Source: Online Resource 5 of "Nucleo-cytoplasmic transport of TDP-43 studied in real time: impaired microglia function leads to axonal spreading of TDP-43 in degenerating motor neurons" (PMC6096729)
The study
The authors use a focused 405 nm laser to injure single motor neurons in the spinal cord of living zebrafish larvae (3–5 days old) and follow tagged human TDP-43, a protein linked to ALS, by confocal microscopy, with microglia present or depleted.

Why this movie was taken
It follows one targeted motor neuron cell body. The text places it among larvae depleted of macrophages/microglia with a PU.1 (spi1b) morpholino; the movie caption itself does not repeat this. Magenta is mTagBFP, filling the cytoplasm of motor neurons (mnx1 promoter); green is eGFP fused to wild-type human TDP-43 (mnx1 promoter). Single merged panel. The first frame is labelled Pre-UV and has drawn outlines marked Nucleus and Cell body; later frames are labelled Post-UV. The printed clock runs from 00:00 to 224:00, most likely min:s. Of 48 frames about 30 are distinct. Scale bar 2 µm.

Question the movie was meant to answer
After UV injury, what happens over time to the shape of the cell body, and to the nucleus and the distribution of TDP-43?

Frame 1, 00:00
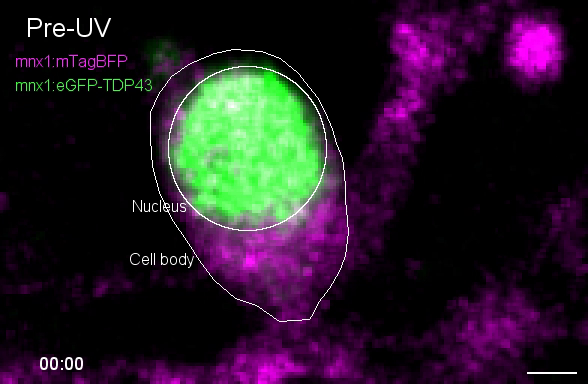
This is a single spinal motor neuron in a living zebrafish larva, with a large round nucleus about 6 µm across set toward one end of a teardrop-shaped cell body. The soma narrows at the opposite pole, where a neurite, possibly the axon, probably leaves. Human TDP-43 is an RNA- and DNA-binding protein that regulates transcription and splicing. Work in other cells shows that it shuttles through nuclear pores, but active import (PMC5935693) and assembly on nuclear RNA (PMC10931518) keep most of it inside the nucleus; in ALS, neurons often lose this nuclear pool and build up cytoplasmic deposits.

Before injury, this neuron looks intact. eGFP-TDP-43 fills the nucleus and falls off steeply at its border to a tenth or less in the cytoplasm, so nuclear retention is working. A small dim patch within the nucleus could be a nucleolus. mTagBFP has no such retention: it fills the cytoplasm and, almost as strongly, the nucleus. That fits its small size, under the 40–60 kDa often quoted for passive passage through nuclear pores (PMC9437005), so it outlines the whole soma rather than the cytoplasm alone. It also marks nearby motor neuron processes.

The laser will now stress this one cell. The test is whether the soma keeps its shape, whether the nuclear compartment holds, and where TDP-43 goes, probably with few or no microglia to clear the remains.

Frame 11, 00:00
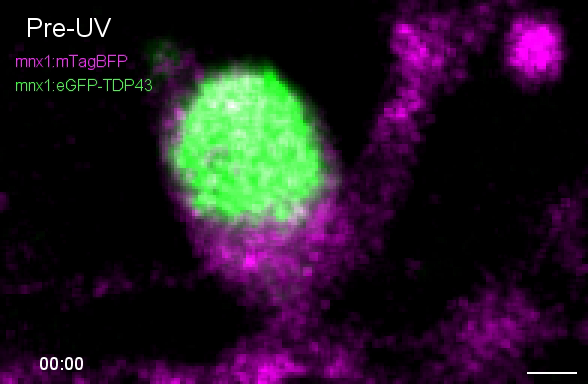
The neuron has not changed: this is still the same moment before injury, with the drawn outlines removed, so it says nothing about how stable TDP-43 is over time. It does give a cleaner baseline. The soma covers roughly 56 µm² in this optical section and the nucleus about 6.5 by 5.8 µm. Cytoplasm forms only a thin rim around most of the nucleus and pools at the opposite pole, then narrows into a neck that probably continues into the neurite. The soma margin is diffuse and, on one side, hard to separate from a neighbouring motor neuron process.

The nucleus is slightly angular rather than a perfect circle, and eGFP-TDP-43 still ends sharply at its edge. Beneath it, mTagBFP runs through the nucleus nearly as brightly as through the cytoplasm. Free mTagBFP has therefore already crossed the nuclear pores in the healthy cell, so seeing it overlap TDP-43 later cannot by itself mean that the envelope has broken.

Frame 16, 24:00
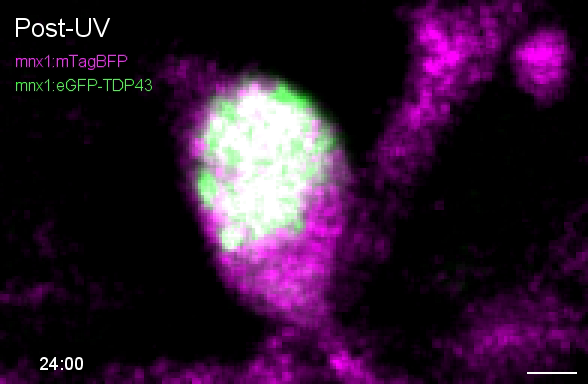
The injured neuron is responding internally before it visibly collapses: its soma keeps its outline, and most eGFP-TDP-43 is still in the nucleus. mTagBFP signal rises throughout this cell, in nucleus and cytoplasm together by 8 minutes, then stays highest over the nucleus at 16 and 24 minutes, while the neighbouring motor neuron process barely changes. Because mTagBFP filled the nucleus before UV, this is not entry through a newly leaky envelope, which would even out the two compartments rather than enrich one. The soma's summed signal climbs by about half without clear shrinkage of its outline, so concentration through water loss is not obvious either. UV-induced autofluorescence is plausible, and a focal shift could contribute.

The nucleus becomes slightly narrower and longer, and its margin less regular. From 16 minutes, small TDP-43-rich lobes, roughly a micrometre or less, stand out along one side; they could be nuclear blebs or TDP-43 gathering near the envelope. Cytoplasmic TDP-43 signal edges up but stays far below the nuclear level, so retention, probably through RNA binding and continued import, largely holds so far.

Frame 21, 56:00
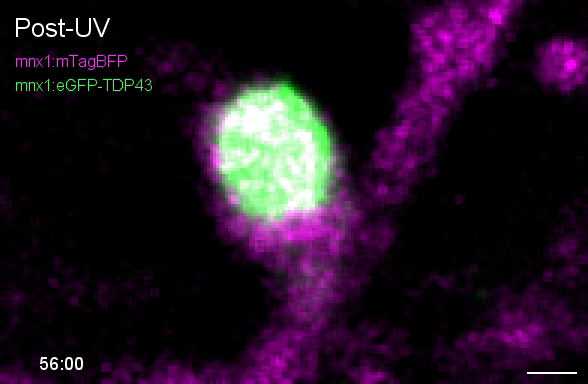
The injured neuron is now shrinking, and its nucleus is compacting with it. Little changes by 32 minutes. The soma narrows below the nucleus slightly at 40 minutes and clearly at 48, and by 56 it is a thin collar leading into a slender neck, its section down about a quarter from before injury to roughly 42 µm². The nucleus contracts from about 6.5 by 5.5 µm to about 5.5 by 4.5 µm and regains a smooth outline. The TDP-43 lobes disappear by 56 minutes, which argues against progressive nuclear blebbing or fragmentation. Water loss and chromatin condensation are plausible causes, although a tilt or focal shift could exaggerate the shrinkage.

mTagBFP fades in the cytoplasm and, less, over the nucleus, while a neighbouring motor neuron process dims only slightly, so general bleaching is unlikely to explain it all. Its sum over the soma has only returned to about the level before UV, so the early rise is subsiding rather than the cell having emptied.

The neck looks greyer at 56 minutes, but mainly because mTagBFP has fallen there: the faint TDP-43 signal in the cytoplasm is no higher at 48–56 minutes than at 24–32. TDP-43 is therefore still held in the nucleus as the cell shrinks.

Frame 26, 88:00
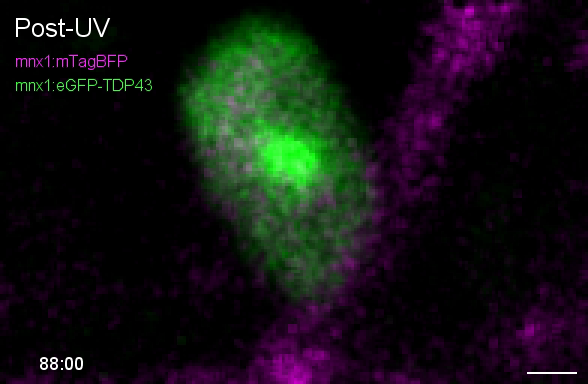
The injured neuron has lost its separation of nuclear and cytoplasmic TDP-43: the TDP-43-rich nuclear region collapses while eGFP-TDP-43 spreads through the soma. That region shrinks steadily, from about 5.5 by 4.5 µm to 4 by 3 µm by 72 minutes and a compact core about 2 µm across by 88. No envelope marker is present and TDP-43 itself outlines the region, so some of this may be protein leaving rather than the nucleus contracting. Cytoplasmic TDP-43 is faint at 64 minutes, obvious at 72 and fills the soma by 80, about five times its level at 56. A leaky envelope or failed import is likely, with condensed chromatin perhaps holding the remainder. A TDP-43 knob on the nucleus at 64 minutes is followed by a round body just beyond it at 72, gone by 80; this could be a nuclear fragment that budded off or a transient condensate.

Meanwhile the soma stops shrinking and balloons to roughly 12 by 7 µm, or 66 µm² in section, somewhat larger than before injury. Water influx through failing ion control is plausible. Its fairly clear edge and nearly unchanged summed TDP-43 signal suggest the membrane still retains the protein. mTagBFP falls by about two thirds, through dilution or leakage, but the neighbouring process also loses nearly half, so bleaching or focus accounts for part.

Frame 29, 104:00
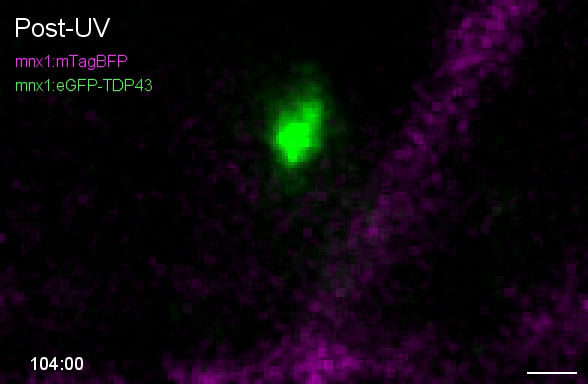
The swollen soma now fails in two steps, leaving mainly a compact TDP-43-rich remnant. At 96 minutes the soma is rounder, about 10 by 7.5 µm and still bounded, but it has already lost about half of its diffuse eGFP-TDP-43 and more than half of its mTagBFP while its section has shrunk by only an eighth or so. By 104 minutes the remaining pool and the soma outline have almost vanished. The emptying thus spreads over about 16 minutes, with contents falling before the outline is lost. That fits a plasma membrane that becomes leaky and then gives way, a necrosis-like (oncotic) death in which soluble TDP-43 and mTagBFP escape and dilute; in other cells, oncotic membranes can pass large molecules before they rupture (PMC3513597). Neither leak nor rupture is seen directly; engulfment by a residual phagocyte or a focal shift is possible, though the neighbouring process persists.

The core is irregular and broader at 96 minutes, then about 3 by 2 µm, brighter, and surrounded by a faint halo. TDP-43 that resists washout is probably bound to condensed chromatin or aggregated, but the movie cannot distinguish these. A very faint trace near the former neck may be leftover neurite or leaked protein.

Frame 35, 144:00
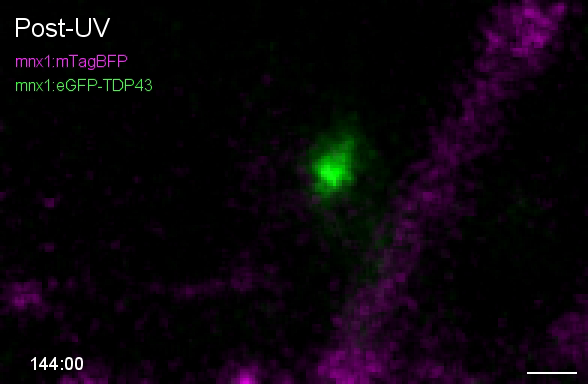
The neuron's remains are now wasting slowly: with the soma gone, the compact eGFP-TDP-43 core persists for another 40 minutes. It changes little until 120 minutes, then dims and contracts from about 3 by 2 µm to roughly 2 by 1.5 µm, with a small bright centre and a faint fringe. It does not split into separate bodies, and no soma outline returns.

This persistence suggests TDP-43 held in condensed chromatin or insoluble protein, with gradual release or proteolysis eroding it. Bleaching or a focal change could also explain the dimming, since other processes come into view. The core moves about 2 µm. Surrounding structures share most of the sideways part, but they do not share about 1 µm of movement toward the former neck. The loosened remnant may be settling along the cell's old axis, or an unlabelled phagocyte may be pulling on it.

A faint TDP-43 trace between the core and the neighbouring process is present throughout from 112 minutes, in line with the former neck. Its persistence favours residual neurite or membrane-bound debris over freely diffusing protein; in another UV-injured neuron from this study, TDP-43 also enters the axon. Slow loss without abrupt removal fits scarce microglia, but no phagocyte is labelled here.

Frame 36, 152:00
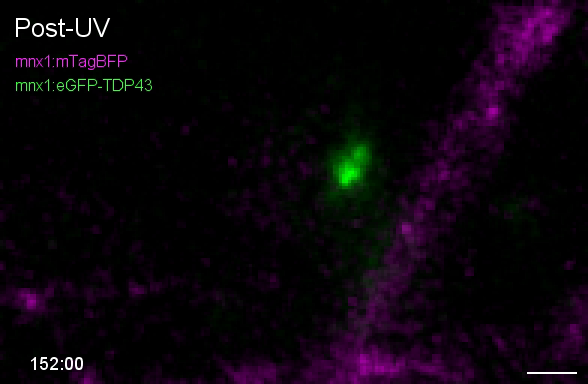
The dead neuron's remnant is still slowly consolidating. Over these eight minutes the TDP-43-rich core tightens to roughly 2 by 1.3 µm, loses part of its diffuse fringe and gives up about a quarter of its summed eGFP-TDP-43 signal, while a smaller centre stays close to the top of the display range. The loosely held protein is therefore probably escaping or being degraded first, leaving a more resistant fraction on condensed chromatin or in insoluble protein, although modest dimming of so bright a centre would be hidden.

The core now looks two-lobed, with a smaller lobe joined to the main one where there was only a dim shoulder before. This could be the start of fragmentation, uneven erosion or a slight rotation, and the lobes have not separated.

The core lies roughly 0.7–0.9 µm closer to the neighbouring motor neuron process, more than the 0.3 µm or so that surrounding structures shift. Loose debris settling in the tissue could explain this, so it is weak evidence for a phagocyte. The neighbouring process remains continuous, so the destruction still appears confined to the targeted cell.

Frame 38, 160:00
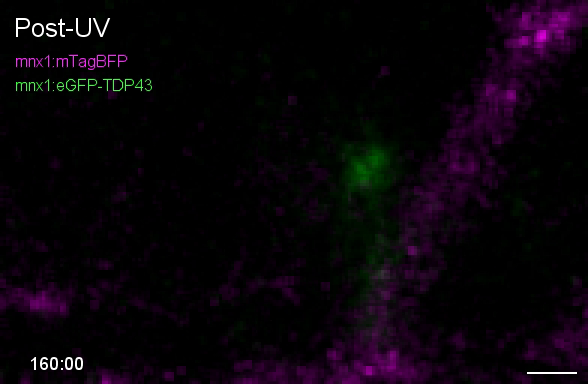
The remnant's resistant eGFP-TDP-43 core is now loosening or has moved partly out of focus. Its peak signal drops sharply in eight minutes, and it broadens to a diffuse patch about 2 µm across. The two lobes remain faintly visible but have not separated, so this is not clear fragmentation. Chromatin or aggregate breakdown could be releasing bound TDP-43, but one frame cannot separate that from defocus. Steady consolidation, as I described at 152 minutes, is therefore less secure.

Meanwhile, the faint TDP-43 trail is clearer, running from the core toward the neighbouring motor neuron process and overlapping mTagBFP there. This supports residual neurite or debris, perhaps revealed by a shift in focal plane. The overlap does not show that the neighbour has taken up TDP-43, because the two may simply lie above one another. The core moves about 0.6 µm, largely along with surrounding structures, so tissue drift explains it without a phagocyte.

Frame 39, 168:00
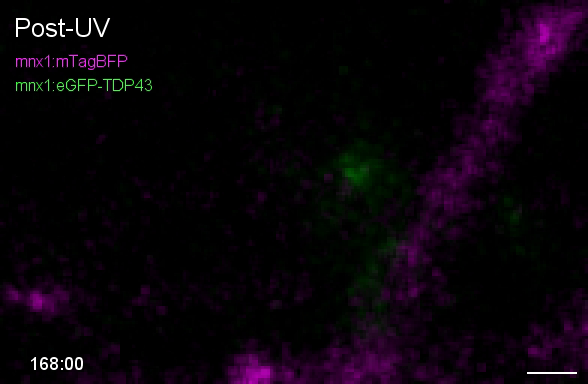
The dead neuron's remnant continues to lose its concentrated eGFP-TDP-43: the core has dimmed again over eight minutes, leaving a weak centre about 1 µm across in a faint, irregular patch, and its two lobes are no longer distinct. A second consecutive drop makes real loss somewhat more likely than a single out-of-focus frame, so the resistant fraction I inferred at 152 minutes is probably less durable than it seemed. Proteolysis, or release as condensed chromatin or aggregates break down, could explain it. Defocus remains possible, because another mTagBFP-filled structure brightens near the foot of the neighbouring motor neuron process.

The TDP-43 trail persists but is patchier, and it overlaps less with mTagBFP in that process, which weakens any case for uptake by the neighbour. That process stays continuous. The core moves only about 0.5 µm, no more than in earlier intervals, and is not removed abruptly; the fading looks like slow decay, although an unlabelled phagocyte cannot be excluded.

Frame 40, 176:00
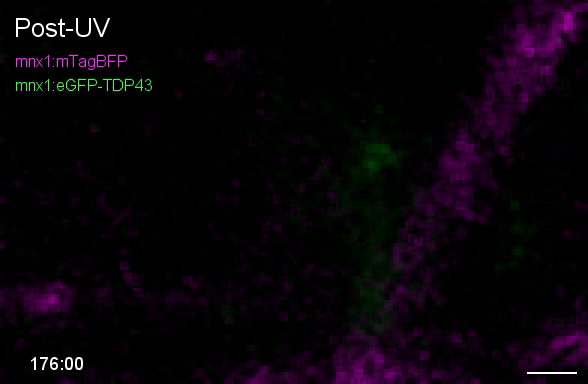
The remnant is still decaying, with its eGFP-TDP-43 now spread more evenly along the debris because the core keeps fading. The core loses nearly a third of its peak signal, leaving a flattened patch about 1.3 µm across. That is no slower than over the preceding eight minutes, though far less abrupt than the drop between 152 and 160. The faint trail holds its total signal and now looks like an almost continuous strand, roughly 1–1.5 µm wide, between the core and the foot of the neighbouring motor neuron process. That shape suggests TDP-43 held in a collapsed neurite or strung-out debris rather than freely diffusing, although a small change in focal plane could reveal the same strand. Since the trail gains nothing, there is no sign that the core's protein is moving into it.

The core shifts about 1.1 µm and lies slightly nearer the neighbour. Nearby structures move only about 0.1–0.4 µm in that direction, so drift covers a minor part; local tissue deformation, a change of focus within the debris or an unlabelled phagocyte tugging at it all remain possible. The neighbour's mTagBFP is patchier and notched along one edge, but its path stays traceable, and this faint signal does not show that it is degenerating.

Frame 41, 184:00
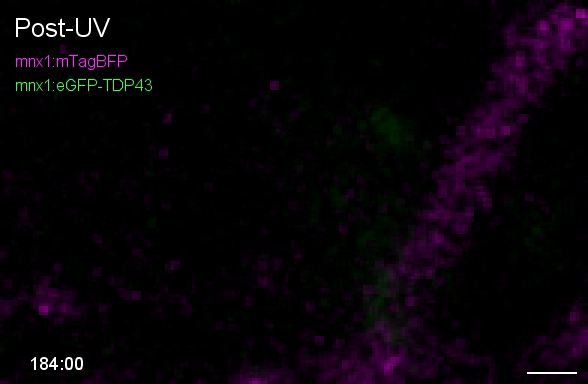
The dead neuron's remnant keeps losing concentrated eGFP-TDP-43. The core drops by nearly half in peak signal and becomes smoother, an oblique patch about 1.5 by 1 µm with no bright centre. That fits continued proteolysis or release of the last bound protein, although defocus could contribute; bleaching alone is unlikely, because the lower end of the debris hardly dims over the same interval.

The nearly continuous TDP-43 strand I described at 176 minutes has not lasted: its middle is now faint and patchy, while its lower end remains clearer, lying against the mTagBFP at the foot of the neighbouring motor neuron process and partly overlapping it. The debris is therefore either breaking up or moving in and out of focus, and the overlap still does not establish uptake.

The neighbour's mTagBFP again forms an even, uninterrupted band, so its earlier notch was probably a focal or noise effect rather than injury. The core moves about 1.2 µm, mainly away from the foot of this process, while nearby structures shift only 0.2–0.5 µm, so tissue drift does not explain most of it. So faint a patch may simply be a different part of the debris coming into focus; a phagocyte moving it cannot be excluded.

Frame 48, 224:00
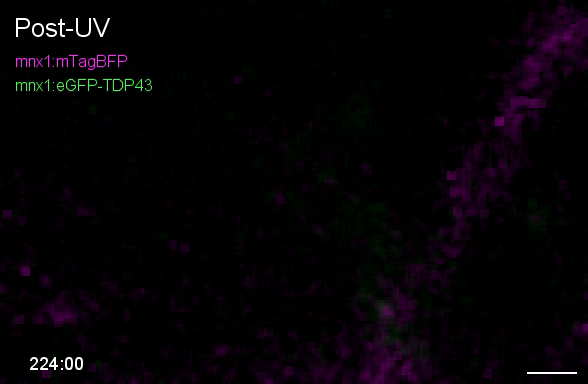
The dead neuron has now lost nearly all of its concentrated eGFP-TDP-43. The former nuclear core is already weaker and looser by 192 minutes, only a small fleck at 208, and a barely detectable haze by 216–224. This gradual fading without abrupt removal fits slow proteolysis or dispersal of the last bound protein, with phagocytes probably scarce, although defocus and bleaching may contribute.

Residual TDP-43 persists near the foot of the neighbouring motor neuron process, so uniform bleaching cannot alone explain the core's loss. A small spot there overlaps mTagBFP, but it could be neurite debris lying above or below the process, so uptake is not shown.

That neighbour's mTagBFP is dimmer, thinner and patchier by 216–224. Focus or bleaching is likely, but I can no longer call the process clearly unaffected. Overall, the targeted neuron went through nuclear collapse, TDP-43 release with soma swelling, abrupt emptying, then slow decay, with no recovery.

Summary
Human TDP-43 is an RNA- and DNA-binding protein, known from other work to be held mostly in the nucleus by import and RNA binding. Before injury, this motor neuron does that: eGFP-TDP-43 fills the nucleus, while mTagBFP fills nucleus and cytoplasm alike. From 8 to 24 minutes after UV, mTagBFP signal rises in this cell, most lastingly over the nucleus, while TDP-43 stays in place. By 56 minutes the soma has narrowed and the nucleus is smaller and smooth, still without release. Between 64 and 88 minutes the TDP-43-rich nuclear region collapses to a core about 2 µm across, TDP-43 spreads through the cytoplasm and the soma swells. By 96 minutes about half of the diffuse TDP-43 is gone, and by 104 the soma has almost vanished, probably through a leaking and then ruptured membrane, which is not itself seen. A compact TDP-43 core remains, contracts by 144 minutes, drops sharply between 152 and 160 and is barely detectable by 224. Slow proteolysis or dispersal, with few phagocytes, is a plausible cause, though bleaching and defocus may contribute.

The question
The movie answers this clearly for one cell's sequence, but only partly for mechanism. In section the soma first narrows (about 56 to 42 µm² by 56 minutes), then balloons past its starting size (66 µm² at 88), then empties (88–104), so it does not simply shrink. The nucleus contracts from about 6.5 by 5.8 µm to 5.5 by 4.5 µm by 56 minutes; after that TDP-43 is its only outline, so the further collapse to a 2 µm core mixes contraction with loss of protein. TDP-43 leaves its nuclear confinement and enters the soma (faint at 64, obvious at 72, filling it at 80), after which only a remnant persists (104–168) and nearly disappears by 224. The movie cannot show whether TDP-43 loss causes death or follows it, nor what microglial depletion changes, since it has no comparison cell and no phagocyte label.

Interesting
First, this cell's mTagBFP signal rises by about half within 8 minutes and is then strongest over the nucleus, while a neighbouring process barely changes. Since mTagBFP filled the nucleus before UV, this is not evidence of a newly leaky envelope. UV-induced autofluorescence or a focal shift is plausible; confidence in the rise is high, in its cause low. A sham-exposed cell, an injured cell without mTagBFP, spectral imaging and z-stacks would test it. A large inert reporter kept out of the nucleus would test the envelope directly.

Second, the nucleus compacts before TDP-43 is released, and the soma then swells and empties over about 16 minutes, its contents falling before its outline is lost. This combines a pyknosis-like nucleus with oncosis-like swelling. I am fairly sure of the sequence, but not of the death pathway. Propidium iodide entry, a membrane marker, a caspase sensor and faster imaging could distinguish regulated from passive lysis.

Third, some TDP-43 resists the emptying of the soma, and a faint trace in line with the former neck remains beside the neighbouring process at 224 minutes. The core may be chromatin-bound or aggregated protein, and the trace is probably neurite or debris; uptake by the neighbour is less likely and not shown. Confidence in the core's persistence is high; in its nature, low. FRAP with a histone label, and a differently coloured neighbour imaged in three dimensions, would help.

